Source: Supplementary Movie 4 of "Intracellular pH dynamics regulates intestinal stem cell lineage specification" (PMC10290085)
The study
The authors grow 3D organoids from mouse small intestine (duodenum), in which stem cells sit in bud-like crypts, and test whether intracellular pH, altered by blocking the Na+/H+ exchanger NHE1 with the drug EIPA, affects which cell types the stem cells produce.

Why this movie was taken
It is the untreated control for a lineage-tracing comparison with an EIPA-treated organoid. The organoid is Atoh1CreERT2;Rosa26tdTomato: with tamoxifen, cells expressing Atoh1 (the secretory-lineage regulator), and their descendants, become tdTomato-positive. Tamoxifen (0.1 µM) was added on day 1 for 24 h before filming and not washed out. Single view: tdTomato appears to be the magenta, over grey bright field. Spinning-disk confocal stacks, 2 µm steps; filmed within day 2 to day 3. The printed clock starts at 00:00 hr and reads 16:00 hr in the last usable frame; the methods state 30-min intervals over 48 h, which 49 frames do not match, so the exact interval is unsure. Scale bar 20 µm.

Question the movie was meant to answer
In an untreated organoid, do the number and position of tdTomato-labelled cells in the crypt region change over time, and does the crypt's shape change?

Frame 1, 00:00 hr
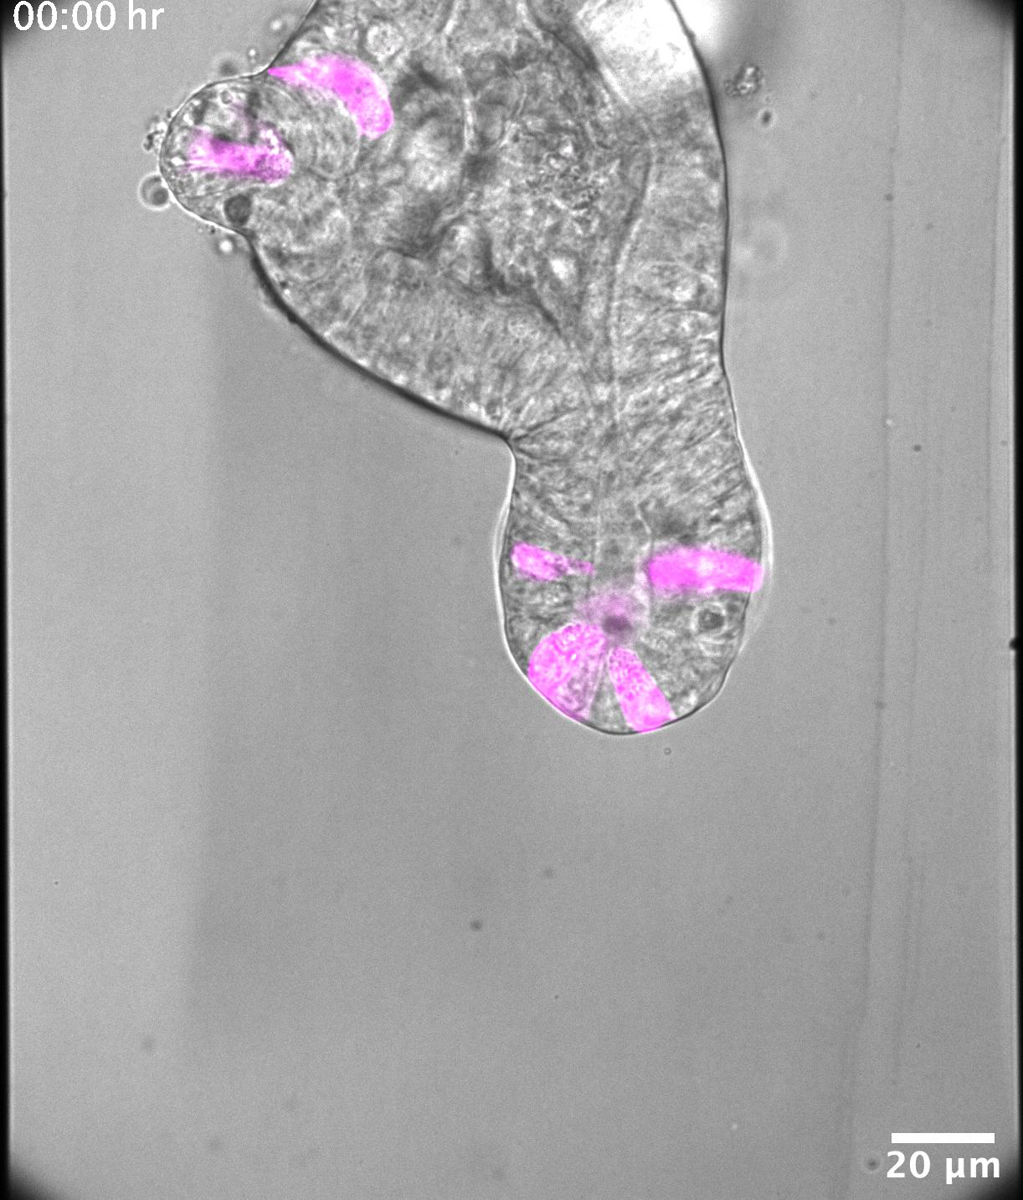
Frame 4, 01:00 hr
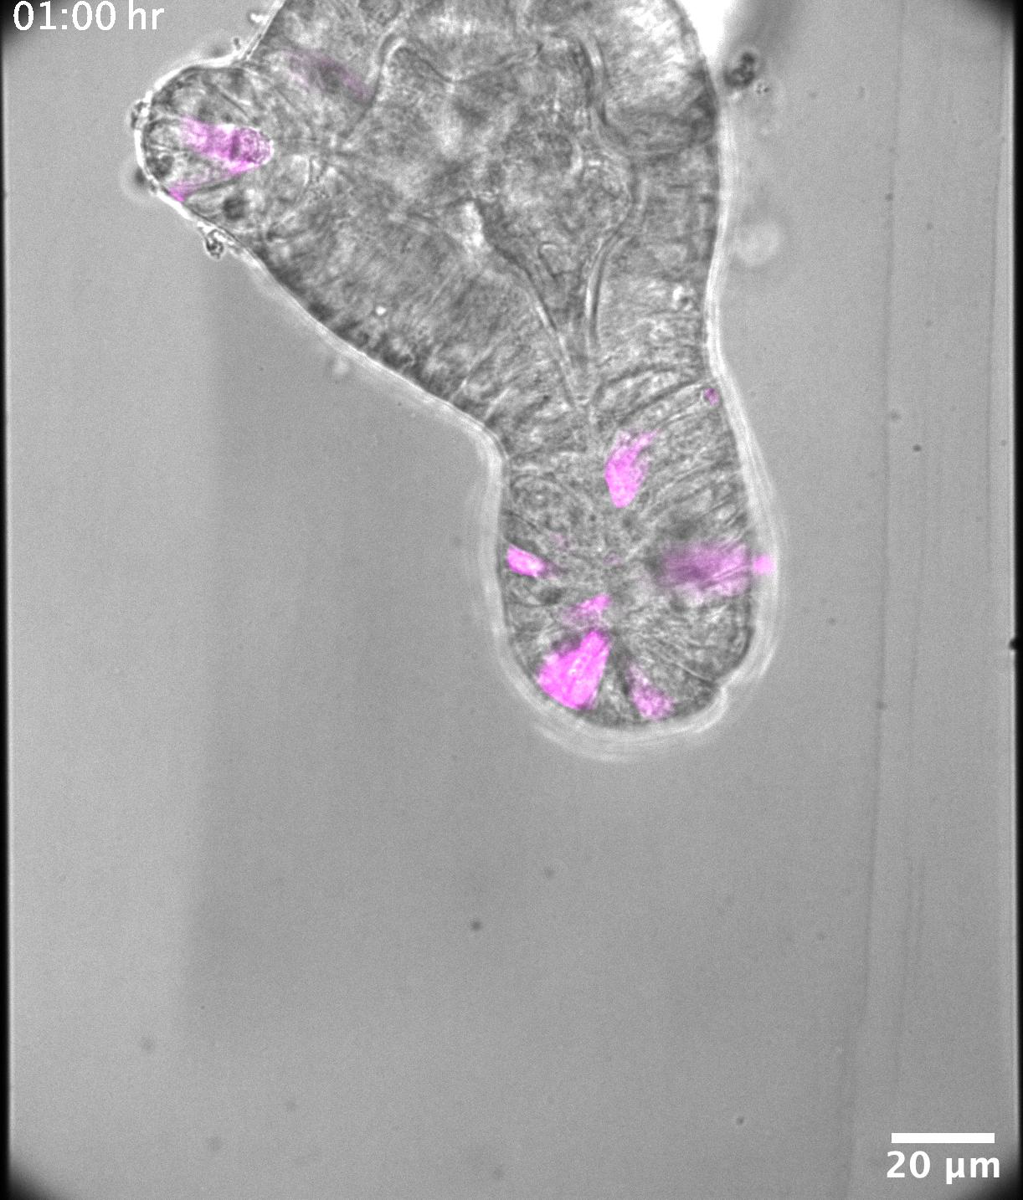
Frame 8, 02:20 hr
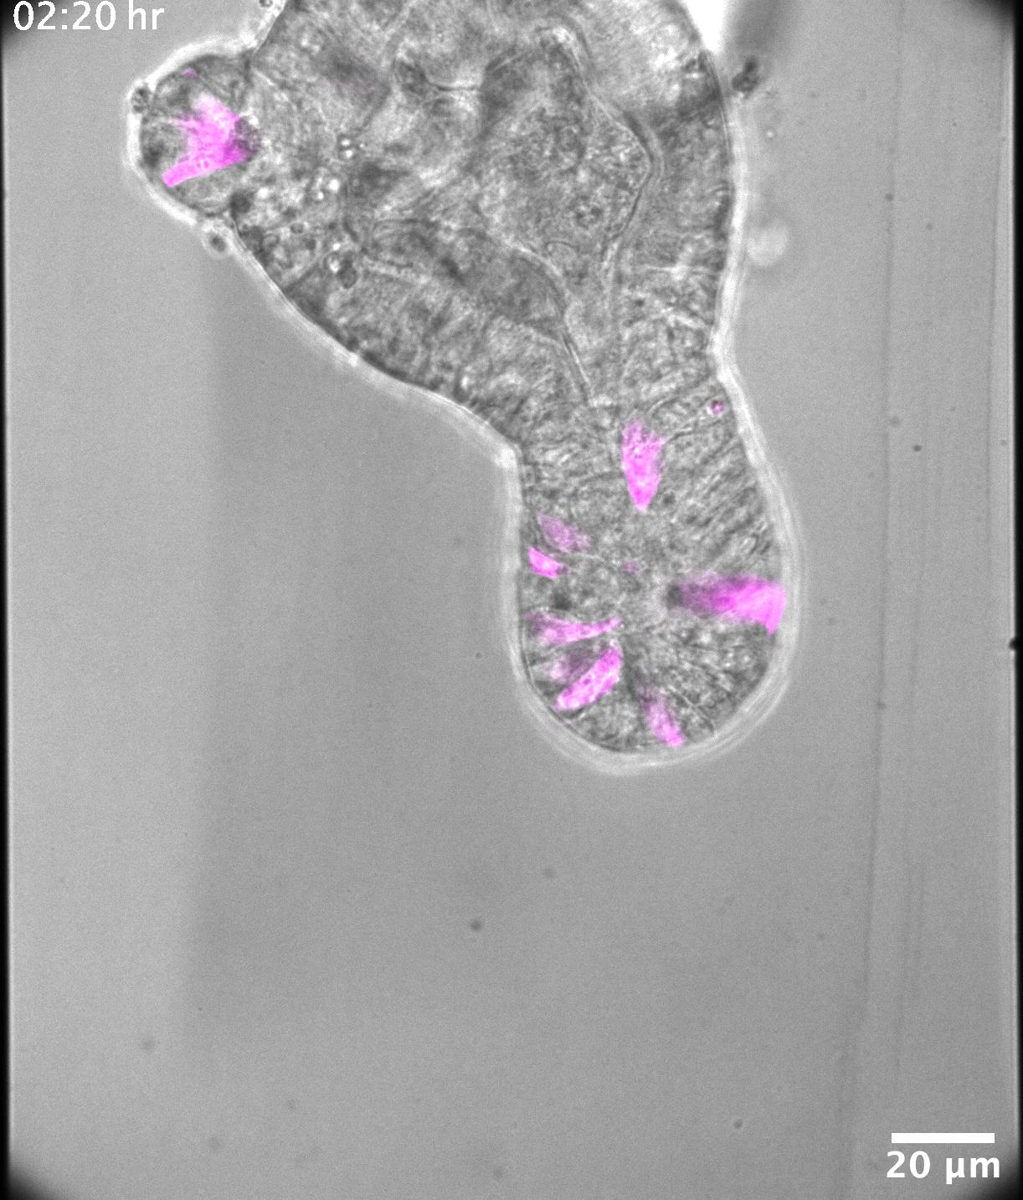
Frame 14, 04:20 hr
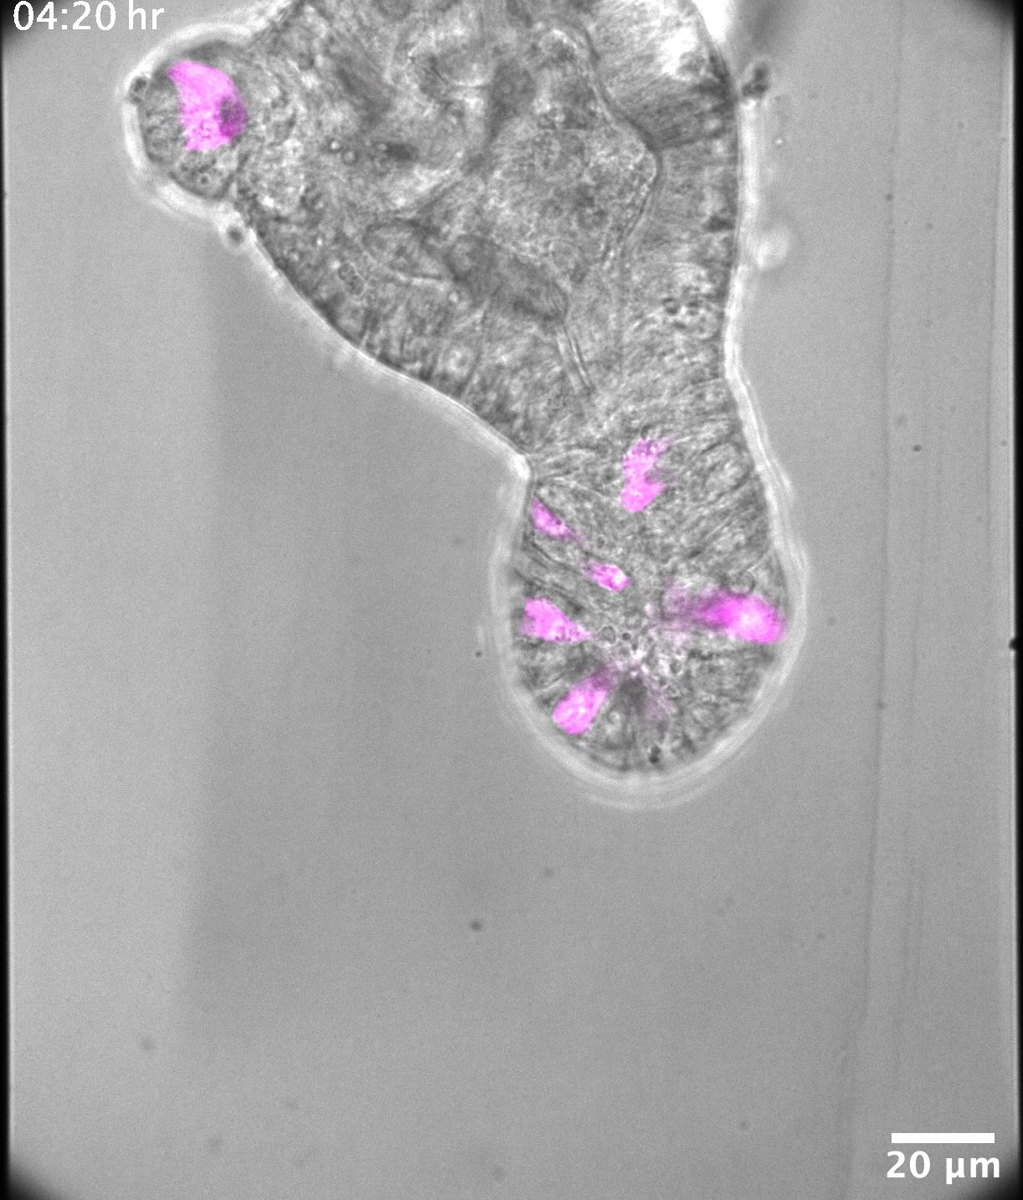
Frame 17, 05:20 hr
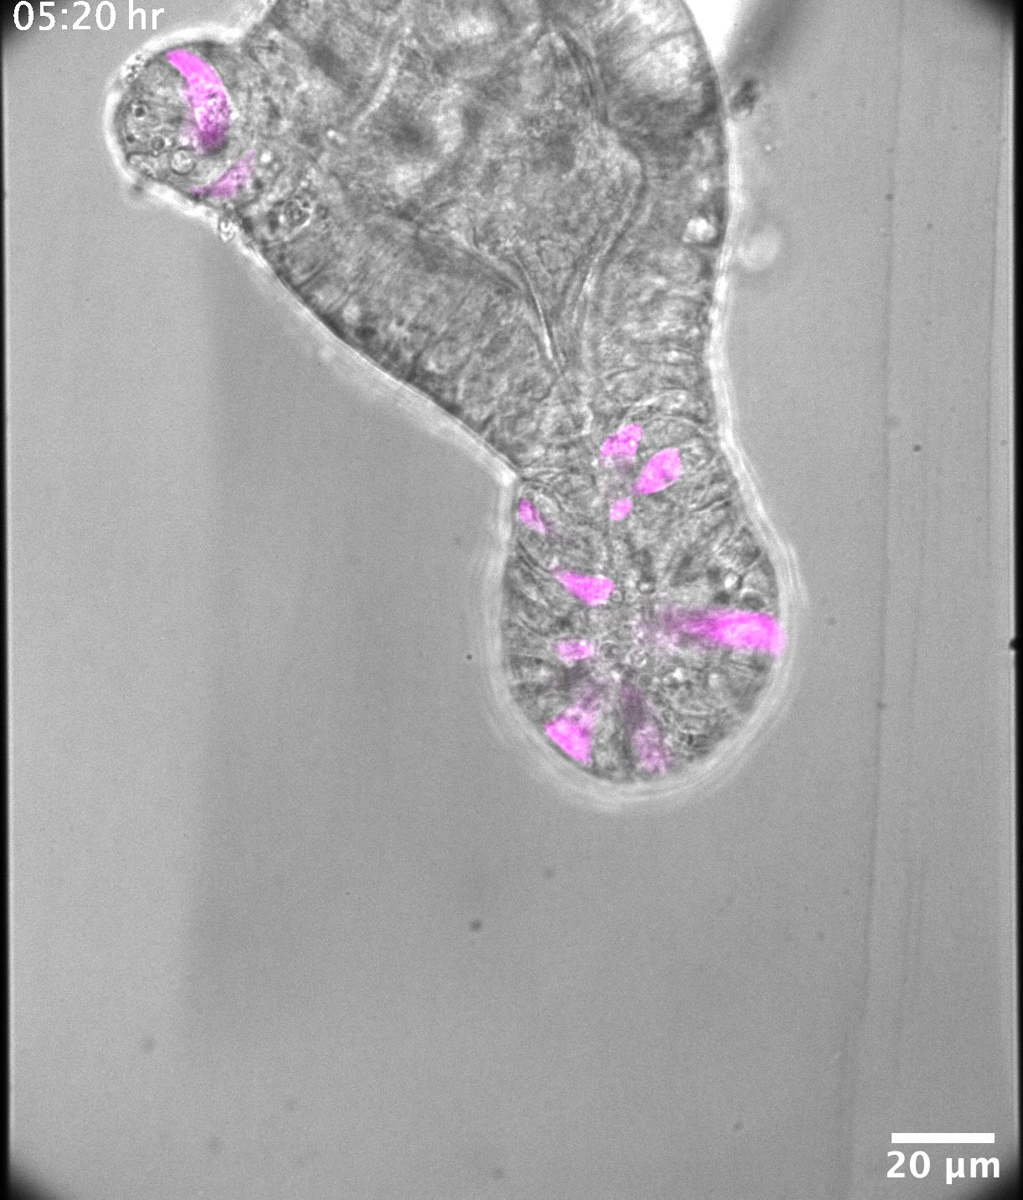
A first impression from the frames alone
A smooth labelled flank cell becomes granule-filled while moving lower relative to the base. Seen: at 00:00 the cell looks smooth while the basal wedges in the same sharp section show tdTomato-free spots; by 15:00-16:00 it is packed with such spots. Notes place it about 31 µm, then about 24 µm, above the base, while neck cells grow more distant. Known: Paneth cells are granulated and move downward under EphB signalling; loss of EphB3 mislocalizes them (PMC4204899). Inference: this may be Paneth maturation and homing seen in one cell within hours. The cell is out of focus for long intervals, so identity is uncertain.

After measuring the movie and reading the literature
Granules probably come into view, not form
One labelled cell in a gut organoid seems to fill with granules within hours, but they appear in a single step when the displayed slice through that cell changes, so a change of view explains it better than rapid maturation, although the missing depth images prevent proof.

A labelled cell on the right of the crypt bulb looks smooth at first and granular at the end. Did it mature into a Paneth cell while sinking toward the base? The decisive test, early z planes, cannot be run. This is one cell in one crypt. The change in appearance is real; rapid maturation is not supported.

The object can be followed in 49 of 49 frames, though often blurred. Its spots lie in the green channel, which is essentially bright field, while the magenta is clipped; they are refractile granules, not demonstrable tdTomato gaps. The authors use such granules to identify Paneth cells.

Relative to unlabelled epithelium, granularity averages 0.74 in frames 1-35 and 1.08 in 36-49. Basal wedges score 1.14-1.25 in frames 1-3, so granules are detectable early. The flank cell's change comes in one interval, frames 35-36, when its visible area rises from 175 to 240 µm2 and its dark apex brightens. In frame 39 the apical granules fade and then return; blurring the late cell by two pixels gives the early value. Just before the step, the dark apical body has about the outline of the later granule pouch. I infer that a different slice of a cell already holding granules came into view.

Several measurements limit that. The bud outline did not refocus at the step. Granularity and halo width correlate over the whole movie, but not within its two parts at p<0.05 or from frame to frame; visible area tracks it better. Two other labelled basal cells, meant as comparisons, gave no clean dark-to-granular switch (0 of 2), and darkness can coexist with granules (frame 38). So I put the section explanation at about 70%, true build-up at 18%, and a swapped cell at 12%.

Distance to the tip falls from about 31.7 to 25.7 µm, mostly by frames 23-31, while the labelled neck group lies farther away. The bulb is widening and skewing, so passive reshaping or a changed section suffices; EphB-guided homing, a known process, is untested.

The paper plots labelled-cell numbers from this experiment (Fig. 5g, Supplementary Fig. 7c) and new granule-bearing Paneth cells on days 1-2 (Fig. 8). Reviewers were told tracking through day 3 was unreliable in many crypts. Elsewhere, 3D tracking finds Paneth-type cells among the slowest movers. No other movie could test this. Low interest.

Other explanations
1) True granule build-up in this cell, about 18%. For: smooth in 3 of 3 early frames where wedges are granular, no halo jump at f35-36. Against: 20-min onset on the printed clock, plateau, f39 reversal, dark apex with the same outline just before.
2) A different labelled cell enters at f30-36, about 12%. For: abrupt area change and new basal hook at f30-35. Against: continuous position and apical body.
For the position change, considered separately: passive remodelling or section change about 85%: the bulb widens, skews and lengthens. Active EphB-guided descent about 15%: distance falls in 1 of 1 cell while neck cells recede, but no movement after f31, a 2D section, and no Eph perturbation.
Bleaching or display scaling: unlikely, the texture is bright field normalised within the frame.

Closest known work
Nearest: PMC10290085 (source, opened): same reporter and same granule criterion for new Paneth cells; differs in using day 1-2 counts rather than one tracked cell. What would be left as new is only the within-hours order of position and granules in one cell, and that is not established here.
PMC10438469 (passages opened): 3D tracking of intestinal organoids; secretory fates such as Paneth and immature mucus cells migrate slowest, terminal cells rarely under 20 h old. Differs: no granule time course.
PMC6389922 (passages opened): DIC time-lapse of Paneth granules in enteroids, about 1 µm, replenished within 21 h of secretion. Differs: refilling in existing Paneth cells.
PMC10036411 (passages opened): review, downward Paneth migration via EphB3.
PMC4204899 (passages opened): afadin loss mislocalises Paneth cells and lowers EphB3; it cites EphB3 knockouts rather than being that experiment.
PMC3356410, PMC3168508: found, not opened.

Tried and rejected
TdTomato voids: unprovable, R and B clip. Gradual gain: slope 0.004 per frame in f1-35 against a step of 0.255. First tip measure followed the halo, redone on its inner edge. Global refocus as the trigger: not supported, halo unchanged at the step and no frame-to-frame correlation. Dark-to-granular switch in tip and left basal cells as a control: 0 of 2 clean; the broad-box tip series also showed no rise. Automatic darkest-spot readings hop between neighbouring bodies and are noisy. EIPA and Lgr5 movies: unusable for this test. The a check 'halo' column is in pixels.

